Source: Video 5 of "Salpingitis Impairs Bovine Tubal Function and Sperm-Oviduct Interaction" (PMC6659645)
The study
The authors collect oviducts from cows in diestrus immediately after slaughter, grade them as healthy or as mildly, moderately or severely inflamed, and compare tissue structure, ciliary beating, particle transport and the behaviour of added sperm by histology, electron microscopy and live cell imaging.

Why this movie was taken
It is the healthy control for the sperm experiments. A piece of ampulla from a healthy cow was cut open, pinned in a dish, co-incubated with 600,000 thawed, washed bull sperm for 10 min at 37 °C, covered with sperm buffer and filmed at about 37.5 °C. Single grey-scale bright-field view through a water-immersion objective; no stain or fluorescent marker. The black side bars are not image. The printed clock runs from 0 to 9.977 s over 300 frames; the methods give a camera rate of 100 frames per second, so whether the clock is real time is unsure. No scale bar; the objective and the time after co-incubation are not stated for this movie.

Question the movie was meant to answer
In a healthy oviduct, how are sperm positioned relative to the epithelial surface, and do they move, and if so how?

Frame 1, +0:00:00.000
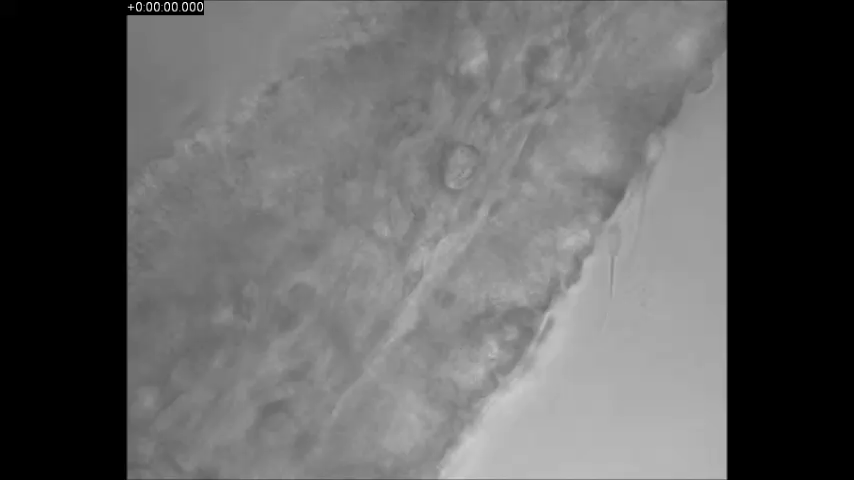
The tissue is a mucosal fold of the bovine ampulla seen from the side: a core of connective tissue, drawn out as strands along the fold's axis, with epithelium along each face bordering the fluid-filled lumen. In the healthy oviduct, ciliated cells move fluid and the egg while secretory cells condition that fluid. Bull sperm are known to bind ciliated cells by the head, mostly in the isthmus but also in the ampulla, through seminal-plasma BSP proteins on the sperm and fucose-bearing partners on the cilia (PMC7536416); binding prolongs sperm survival until capacitation and hyperactivated beating help release them. The experiment asks whether sperm added to healthy tissue take up this head-on position and keep beating.

One sperm already sits in that orientation: its flat, paddle-shaped head lies close to the epithelial border, while its darker midpiece and faint tail slant into the lumen at roughly 30° to the epithelium, close to the angle reported for actively beating bound bull sperm (PMC7536416). One frame cannot separate binding from a swimmer just arriving. A thin, dark line comes down the fold from just above this sperm and may be another sperm's tail, and a slender refractile body lying along the epithelium farther down may be a further sperm seen edge-on. The epithelial border looks continuous, with some rounded bulges, probably cell apices. Individual cilia are not resolved, so neither their beating nor the sperm's motility can be judged yet.

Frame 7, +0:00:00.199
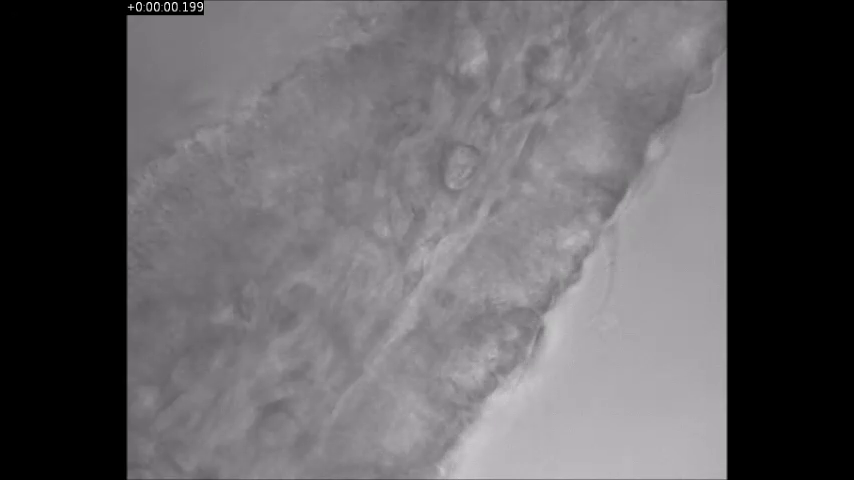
The sperm is alive and its flagellum is beating while its head keeps its place beside the epithelium. The midpiece starts straight and points into the lumen, swings toward the epithelial face, then comes back as a faint curve. Dynein-driven sliding of axonemal microtubules, powered by ATP, probably produces this bending. The head and midpiece fade and sharpen as they move, so the sperm probably also rolls or tilts out of the focal plane.

A free swimmer should push forward with such strokes, so pivoting without net advance favours a tethered head. The case is still modest: if the frames were taken at 100 per second, this interval is only about 0.06 s, too short for a swimmer to travel far. Passing cilia could also rock the head.

The slender body farther down the fold flickers between bright and dark without leaving its place, consistent with a second held sperm rocking, though ciliary movement could do the same. The connective tissue core stays still, so the motion is local to the surface.

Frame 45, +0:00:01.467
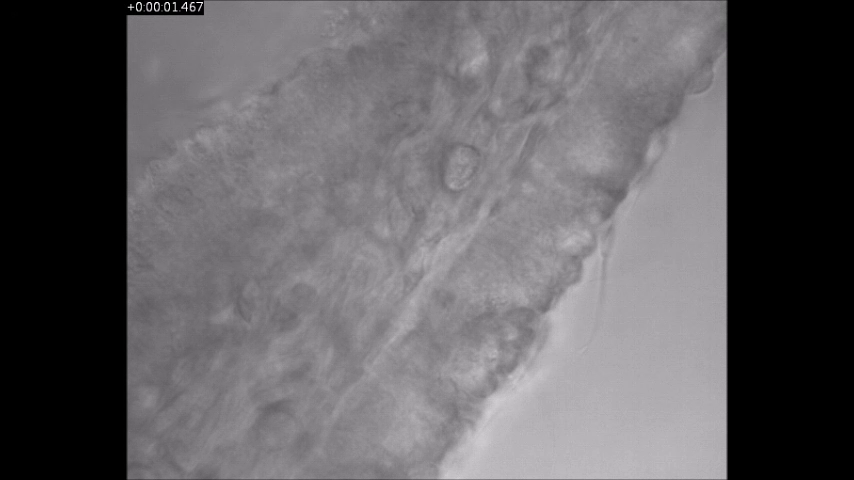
The sperm is now much more convincingly tethered: its flagellum beats about once every six frames, yet its head only rocks and tilts beside the same patch of epithelium. That is about 16 beats per second if the camera ran at 100 frames per second, or 5 if the clock is real. Even at the faster rate this interval spans about 0.38 s, when a free bull sperm would typically cover several head lengths. Receptor-mediated head binding probably resists the thrust, though trapping among cilia could look similar.

It has company. Just up the fold a second body of about head size moves at the border, and its own dark midpiece and curved tail swing repeatedly into the lumen beside the first sperm, so it is very probably another attached sperm. The slender body farther down flashes from streak to blur and back every two to three frames at one site, as a flat head would when rolling between edge-on and face-on. Beyond it a faint arc appears in the lumen several times, probably a distal flagellum whose owner is unclear.

On the opposite face, a dark streak recurs at one spot at the border and a thin line extends from near it down the fold, possibly one more held sperm. Two oval bodies larger than a sperm head tumble past it down the fold on parallel paths at similar speed and leave. They are probably shed cells or debris carried by a current, which the held sperm resist.

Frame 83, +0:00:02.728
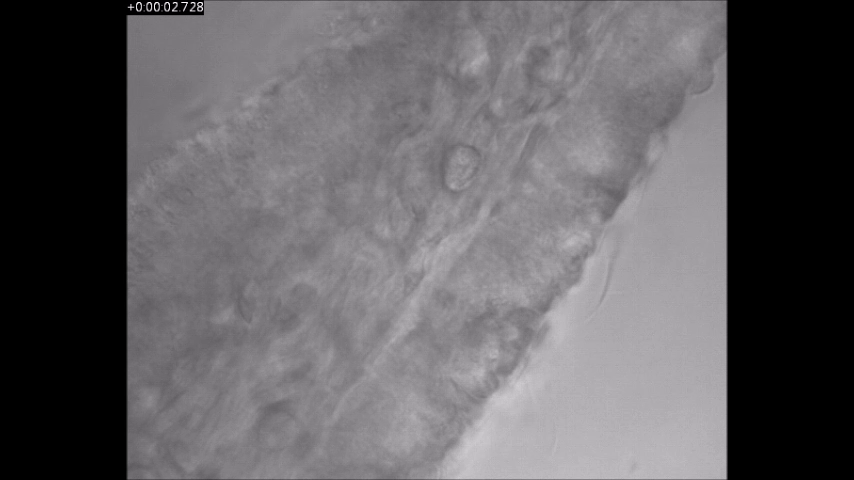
Attachment persists while the motor keeps running: the upper sperm's flagellum goes on beating about once every six frames without carrying its cell away from the same patch of epithelium. The tail lies close along the epithelial face, opens outward into the lumen, returns to the face and ends bowed outward again. Bending in both directions from a fixed base fits dynein driving the axoneme while the anchored head end resists the thrust. The steady, repeated stroke gives no sign of the erratic, whip-like beating of hyperactivation, though that cannot be excluded from a side view.

The two thin lines that diverge here belong to two cells. The neighbour just up the fold sends its own long, curved tail down past the upper sperm, and it repeats about every five frames rather than six. Two rhythms side by side argue for two independent motors, not for one bent tail or for shared rocking by cilia.

The sperm farther down stays at its site and keeps alternating between long streak, short bright body and blur, which fits continued rolling of a flat head. The arc in the lumen beyond it returns about every six frames, far more slowly than that head flashes, so it may belong to a different sperm. A small bright body runs quickly down the fold close to the epithelium, which suggests a current; the attached sperm stay put.

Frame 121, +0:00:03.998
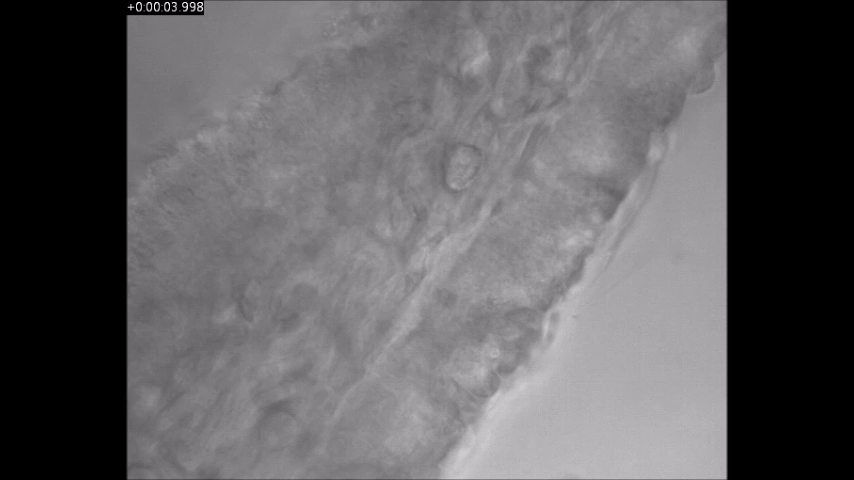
The sperm on this face stay anchored and active while the lumen fluid moves past them. The upper flagellum swings from a long, sharp midpiece pointing down the fold to faint curves close to the epithelium. The thin line thrown steeply into the lumen, and one of the two nearly parallel strands at the end, fit the tail of the neighbour attached just up the fold, which keeps its own faster rhythm.

The sperm farther down goes on turning from a slender streak to a bright-centred oval every two to three frames, as a flat head would when rolling between edge-on and face-on. At the face-on phase it stands slightly off the epithelial border, so its hold is probably flexible, perhaps on moving cilia. The faint arc reappears in the lumen beyond it.

A tumbling body, larger than this head and so probably a shed cell or debris, travels down the fold at a steady pace, about a quarter of a sperm-head length per frame, and leaves. Steady passive transport suggests a current, probably cilia-driven, which may also bias the tails' down-fold direction. In similar preparations, immotile and unbound sperm were flushed away by the ciliary current (PMC7536416). The sperm here are not carried along, which favours attachment.

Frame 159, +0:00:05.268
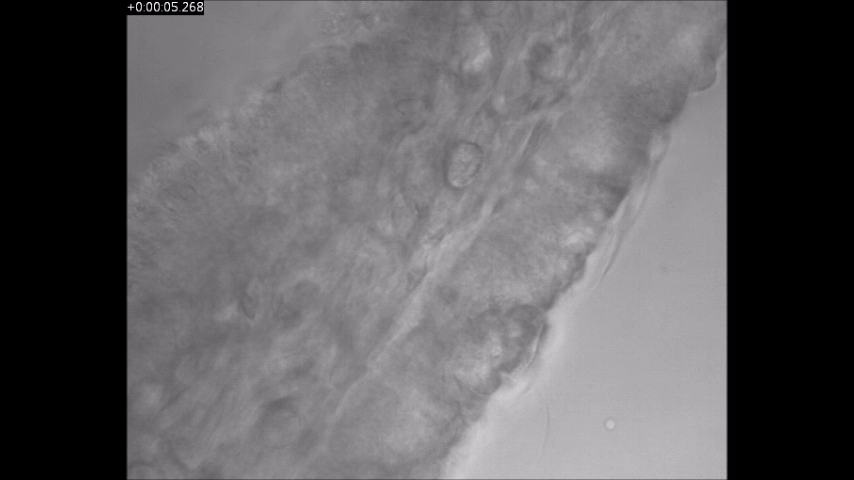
The lower cell is very probably a self-driven, attached sperm rather than a body rocked at random by cilia: its head keeps flipping between a slender streak against a rounded epithelial bulge and a broader form tilted outward, regularly, every two to three frames. It does not settle in either state. A tail-like line runs from it down the fold. A head that moves a little but always returns suggests a compliant tether, such as ciliary membranes, though cilia cannot be resolved.

A faint arc curves into the lumen just beyond this head again and again, about once every six frames. That is much slower than the head's flashing, so the arc is probably not this cell's distal flagellum but the tail of another sperm whose head is hidden nearby.

The upper flagellum keeps bending from its fixed base, from a long, smooth curve to a tight bow against the epithelium. The thin line at a steep angle to it is the outer part of a tail coming from the neighbouring sperm up the fold.

Small round particles drift down the fold, one changing focus as it goes and a second following, at about the pace of the earlier tumbling body. This supports a current, while the sperm hold their sites. The tissue itself begins to slip slightly and change focus, too slowly to explain any of these rhythms.

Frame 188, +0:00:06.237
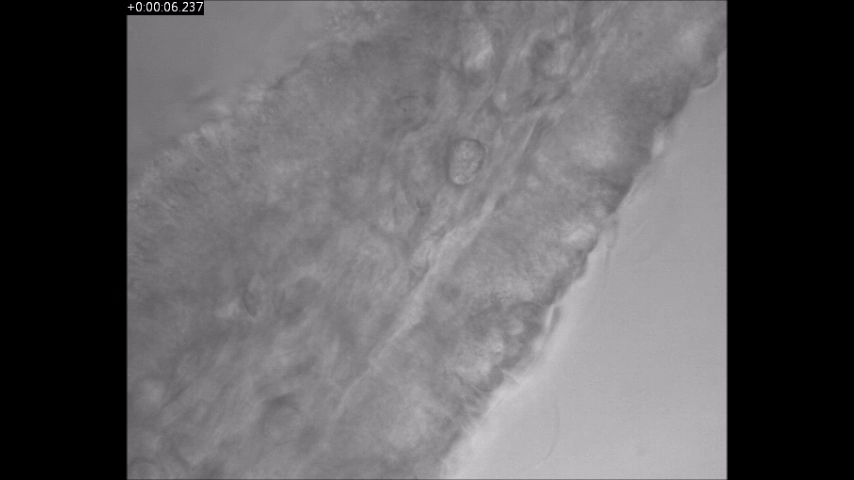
The sperm remain anchored by the head end while their flagella work against that hold. The upper flagellum sweeps from a long curve down the fold to a sharp midpiece beside the epithelium, bows into the lumen, then fades, once about every six frames. Its paddle-shaped head reappears face-on at the same patch of epithelium, so the cell is probably rolling about its tether. The second thin line that crosses it and then stands apart is the tail of the neighbour up the fold, which also stays at its site.

The lower sperm keeps turning between a slender streak against its bulge and a shorter, broader body tilted slightly into the lumen, again suggesting a compliant hold. The faint arc beyond it comes and goes about once every six frames, out of step with this head, so a separate flagellum remains the better reading.

The round particle moves down the fold and leaves, and a second one follows in parallel at similar pace. Such shared motion favours a current, probably driven by unresolved cilia, which fails to dislodge any of the sperm. The fold slips slowly by less than a head length and its focus changes, but the sperm keep their places on it.

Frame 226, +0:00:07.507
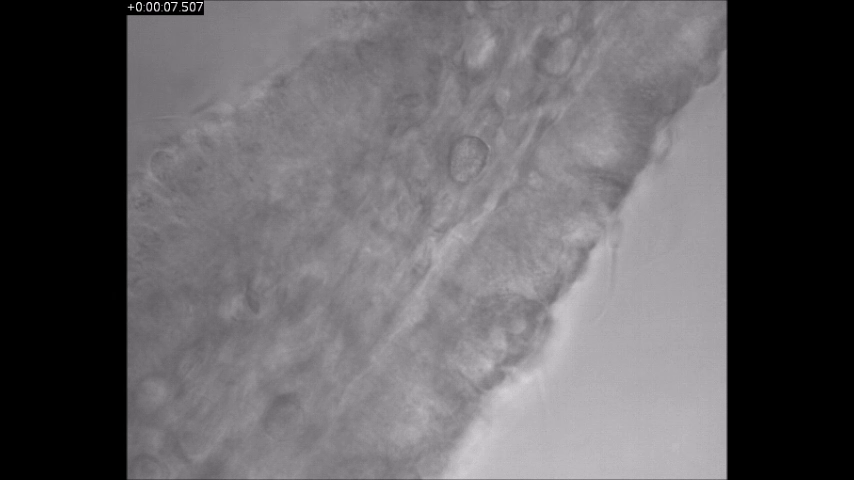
Head-on attachment is a repeated arrangement in this healthy tissue. The neighbour just up the fold from the upper sperm is clear again: small, oval, head-sized bodies sit at the border there, and a dark midpiece and thin curved tail sweep into the lumen beside them. It has been at this site beating at its own rhythm all along, so it is not a new arrival. A body still farther up alternates more slowly and may be another head in a small group.

The upper sperm's midpiece sharpens, bows and straightens while its head end stays put, finishing with the paddle-shaped head visible. The lower head alternates between dark and blurred beside its bulge as a line lies along the epithelium. The arc in the lumen beside it is now sharper and at times doubled, showing that more than one tail works at this site; the changed focus probably helps to reveal it.

On the opposite face, a short dark streak at the border and a thin line running from it down the fold are probably an attached sperm, since a similar streak and line were already there at about 0.7 to 1.5 s. The rounded epithelial outlines beside it are new mainly because the fold has slipped by about a third of a sperm-head length and come to a different focus. Small particles still pass down the fold without displacing the sperm.

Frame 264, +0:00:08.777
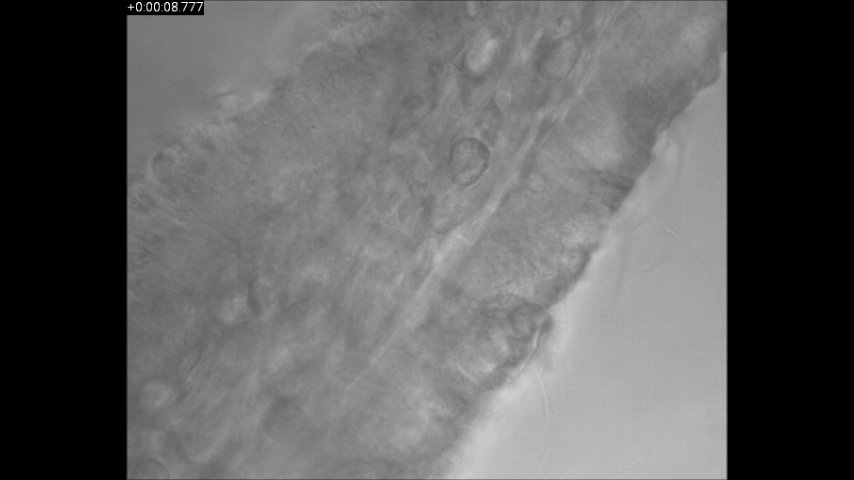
The sperm on this face keep working against their anchors, with no sign of net progress. The upper flagellum curves down the fold, shifts close against the epithelium, then opens into a long arc away from it. Its base holds the same patch through these strokes, as expected if dynein is bending an axoneme fixed at the head end. Its midpiece is sharp one frame before the end and indistinct in the last, so this fade is part of the stroke, as the tail leaves the focal plane, and not a release.

The neighbour up the fold keeps its site, and its curved tail beats beyond the upper midpiece, with a longer, fainter line reaching farther into the lumen at moments. The lower head goes on flipping between blur and slender streak against its bulge. The arc beside it returns about once every six frames, still unrelated to the head's faster rhythm, which fits a separate sperm attached close by.

On the opposite face, the short streak at the border recurs and the thin line beside it fades and returns, so an attached sperm there is likely. Sperm on both faces lie with the head up the fold and the tail down it, the direction in which loose particles drift.

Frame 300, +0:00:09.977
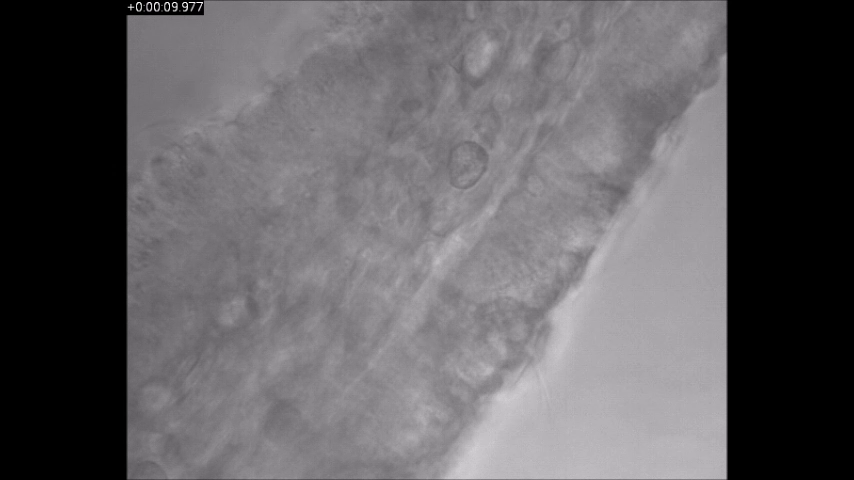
The upper sperm is still held and still beating: its flagellum returns again and again as a sharp, dark line close to the epithelium, opens into the lumen, then blurs, at about the rhythm it had at the start. The neighbour up the fold and the lower head also keep their own rhythms to the end. At least three motors have therefore run without pause and without moving their cells off their sites.

At the lower site, thin lines lie along the epithelium while one or two separate arcs enter the lumen. With its steady rhythm of about one stroke every six frames, against two to three for the head's flashing, the main arc is probably a neighbouring sperm's tail, although its head is never seen. Sperm may thus be held in small clusters here.

On the opposite face the streak and thin line return at the same place, so a sperm is probably attached there too. Overall, the healthy epithelium holds sperm head-on, at a shallow angle, while dynein-driven beating continues without visible net progress. The movie covers only about 3 s if filmed at 100 frames per second, and cannot identify the binding molecules.

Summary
In the healthy oviduct, ciliated cells move fluid and secretory cells condition it. Ciliated cells are also known to hold bull sperm by the head, prolonging sperm life until capacitation helps release them. Here a sperm lies at the fold's epithelium at 0 s, head at the border and tail slanting into the lumen. It bends its flagellum about once every six frames throughout while the head only rocks and rolls. Dynein probably drives this bending against a head-end anchor. A neighbour just up the fold is present from the start and beats about every five frames. A third sperm, farther down the fold, flips its flat head every two to three frames at its own site. Near it, a tail arc with a different rhythm suggests another sperm whose head is hidden, and one more is probably held on the opposite face. From about 1 s, loose bodies drift down the fold in a current, yet the sperm stay. Brief fades of the upper tail, as at 8.8 s, are phases of its stroke, not release. Cilia are never resolved. The clock reads about 10 s, but only 3 s passed if filmed at 100 frames per second.

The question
Sperm sit with their heads at the epithelial surface and their tails directed into the lumen or along the epithelial face, the clearest one at a shallow angle of roughly 20–30°. This fits the tangential binding at about 30° described for actively beating bull sperm in healthy ampulla (PMC7536416). They move by beating the flagellum and by rocking or rolling the head, without visible net progress. Position is clearest at 0 and 7.507 s, when the paddle-shaped head and midpiece are visible; comparison with 1.467 and 5.268 s shows the tail bending from the same base. The upper sperm beats about 16 times per second, and its neighbour 20, if the camera ran at 100 frames per second; if the clock is real, the rates are about 5 and 6. The lower head's true rate may be masked by the sampling. The hidden sperm and the one on the opposite face are less certain. Binding to cilia, the molecules involved and how long attachment lasts cannot be determined.

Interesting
1. The sperm seen on both faces lie with the head up the fold and the tail down it, the way particles drift. The current may align tethered sperm so that they face upstream. Confidence is moderate for the shared direction and low for the cause: few sperm are visible, and fold geometry or binding itself could do the same. Tracking beads and tail angles while reversing the flow would test this.

2. The heads roll and, in the lower sperm, shift slightly off the border but return. The tether may be compliant, perhaps a few ciliary contacts, letting the sperm turn without detaching. Confidence is moderate for the motion and low for the cause. High-speed imaging with labelled cilia and membranes, plus optical-trap pulling, could measure the tether.

3. Close neighbours keep different, steady rhythms (about six, five and two to three frames per cycle), and the arc at the lower site has a rhythm slightly unlike the upper sperm's and far from the lower head's. Each tethered sperm probably runs its own motor without falling into step, and sperm may share favourable patches of epithelium. Confidence is high for the separate rhythms and low to moderate for clustering. Labelled sperm, focal stacks and markers for ciliated and secretory cells would show whether binding clusters and on which cells.

